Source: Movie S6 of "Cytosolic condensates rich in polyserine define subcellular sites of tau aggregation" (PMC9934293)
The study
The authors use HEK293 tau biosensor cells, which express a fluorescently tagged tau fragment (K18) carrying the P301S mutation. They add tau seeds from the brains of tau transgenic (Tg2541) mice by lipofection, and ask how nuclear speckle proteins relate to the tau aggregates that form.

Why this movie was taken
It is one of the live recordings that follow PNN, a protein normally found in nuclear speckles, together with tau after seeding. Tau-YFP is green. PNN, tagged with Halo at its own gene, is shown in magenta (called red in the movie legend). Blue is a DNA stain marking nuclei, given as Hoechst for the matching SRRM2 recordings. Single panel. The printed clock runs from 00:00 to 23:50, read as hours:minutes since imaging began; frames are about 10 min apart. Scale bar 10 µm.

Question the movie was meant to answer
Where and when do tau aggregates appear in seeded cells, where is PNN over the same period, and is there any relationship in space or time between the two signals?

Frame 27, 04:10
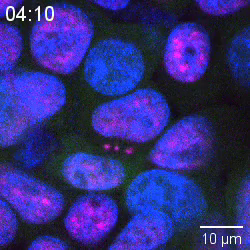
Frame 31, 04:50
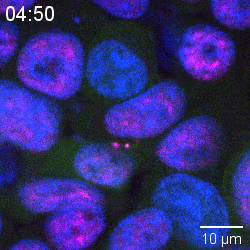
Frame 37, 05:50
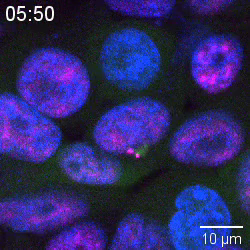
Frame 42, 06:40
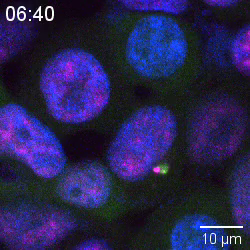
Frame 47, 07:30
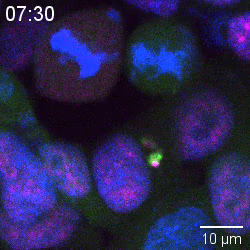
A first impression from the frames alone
The PNN/tau cluster travels most of the way around its host nucleus, largely in one direction. Seen: relative to the host nucleus centre, the cluster sits below at 04:10-05:50, lower right at 06:40, right at 07:10-08:10, top at 09:20-10:40, stays near the top until about 13:50, then moves to upper left at 15:00, left at 16:30-18:10 and lower left by 22:10. It is partly back at the left by 23:50. By eye this is around 300 degrees, nearly all in one sense. The neighbour with the nucleolus-like hollow stays on the same side of the host from about 07:10 onward, so rotation of the whole colony does not explain it. The notes call it held in place, but it is held close to the nucleus, not at a fixed angle. Inference: the inclusion may ride with a centrosome or a cytoskeletal cage that circles the nucleus, or the whole host cell may turn. The pause near the top overlaps the compaction phase.

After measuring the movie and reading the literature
Tau clump and its nucleus turn together
In one cultured cell a tau clump swept most of the way around the nucleus while landmarks inside that nucleus turned about as far in the same direction and the surrounding cells did not, so either the nucleus or the whole cell was turning.

Two things could not be tested. No membrane or cytoplasmic landmark is visible, so a nucleus turning in a still cell cannot be told from a whole cell turning; and no centrosome, microtubule or motor was labelled or inhibited. All tracking of this event is of one cell in one plane.

The observation holds. The PNN/tau cluster moves from below the host nucleus, through right and top, to lower left: net about 290 deg, with 388 deg forward and 115 deg backward after smoothing. It pauses near the top between about 10:40 and 14:30. The start is insecure: before 05:50 the bodies lie between two nuclei, the authors' Fig. S3A outlines the lower cell at 05:00 and the upper from 06:50, and my tracker changes object at frame 37. The safe arc is about 285-300 deg.

The nucleus is not still. A bright PNN speckle inside it moves from lower left, through bottom and right, to the top between 05:40 and 10:30, about 240 deg. From 06:20 to 18:20 the cluster turns 220 deg, PNN texture 237 and Hoechst texture 273; the method recovered synthetic rotations exactly. The ring of neighbours turns 20-42 deg the other way. So in this cell, nuclear or whole-cell turning explains most of the sweep, and the reader's first idea, an inclusion circling the nucleus, accounts at most for part of it.

Several measurements count against a simple rigid picture. Between 07:30 and 10:50 the nucleus turns 55-90 deg more than the cluster. After 19 h the two texture channels disagree. In Movie 3 texture drifted 50-105 deg while the aggregate stayed within 30, although the speckles look fixed by eye. After 10:50 in the main cell the offset is roughly steady, but only about 58 deg of turning tests it. A change from loose to attached is therefore a suggestion.

No link to tau is shown. An aggregate-free neighbour turned about -99 deg in two hours, and the host's fast phase coincides with two dividing neighbours. A near-full turn was seen in 0 of 5 other movies opened; Movie 7 shows a smaller shared turn by eye.

The paper prints stills of the first half of the sweep; the passages read do not mention rotation. The nearest paper opened, PMC12934672, does not report it in the passages read. Nuclear rotation is established knowledge from memory, not retrieved here. This is one new case of a known kind.

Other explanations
(1) Inclusion circles a stationary nucleus on a centrosome or cage (the reader's first inference). Against: nuclear landmarks turn too. It remains possible for the slippage of 55-90 deg. As main cause: about 10%. No centrosome or microtubule label, so untested.
(2) Colony rotation or drift. Against: neighbour ring -20 to -42 deg, opposite sign. About 2%.
(3) Switch of host. Not excluded before 05:50; from 06:00 the same nucleus is followed in ten-minute views.
(4) Texture follows the inclusion's dent rather than the nucleus. Not a good account of 05:40-10:30, when nucleus and cluster turn by different amounts, but could inflate the later agreement. A rerun at r<18 px with green pixels masked agrees to about 18 h; not fully excluded.
(5) Tau causes the turning. Not shown, and a count speaks against it: aggregate-free neighbour H turned about -99 deg in 2 h (frames 65-77) and -120 in 4 h. An automated, noisy survey gives nets up to about 150 deg for other tracked nuclei, aggregate hosts not removed.
(6) Pushing by dividing neighbours: the fast phase coincides with two adjacent divisions. Untested.

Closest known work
Nearest opened: PMC12934672 (passages), live tau biosensor cells in which cytoplasmic aggregates precede a perinuclear ring and nuclear aggregates; same system, no rotation in the passages read. PMC9934293 (source, passages): same movie, no rotation reported. What is left as new: one measured case of a tau inclusion and nuclear landmarks turning together by over 200 deg.
Abstract only, not opened: PMC2593798, juxtanuclear huntingtin aggregates indent the nuclear envelope, no motion; PMC9033585, aggresome assembly at the centrosome; PMC6357990, review of nuclear positioning by LINC complexes; PMC5974301, nuclear re-orientation in polarisation.
From memory, untested: rotation of interphase nuclei driven by dynein or actomyosin is long described; targeted searches did not return those papers, so the absence of a match is weak evidence.

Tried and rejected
First segmentation broke up after frame 60 and was discarded; a seeded one replaced it, and frames with merged masks (such as 115 and 118) were dropped. Long axis is unreliable after about 10 h, when the nucleus is round and dented. The survey of other nuclei accumulates error and may swap identities. Movie 3 texture drifted 50-105 deg while the aggregate stayed at 37-67 deg: taken at face value this speaks against rigid attachment; by eye the speckle pattern looks fixed, so the value may be drift, and it also warns that cumulative texture error can be large over long runs. Dark nucleolus after 20 h: not followed reliably, and it did not clearly turn with the inclusion. Corrected from my first draft: neighbour H rotation, smoothed net angle, and the early 'lead' of the cluster, part of which was a change of tracked object at frame 37.

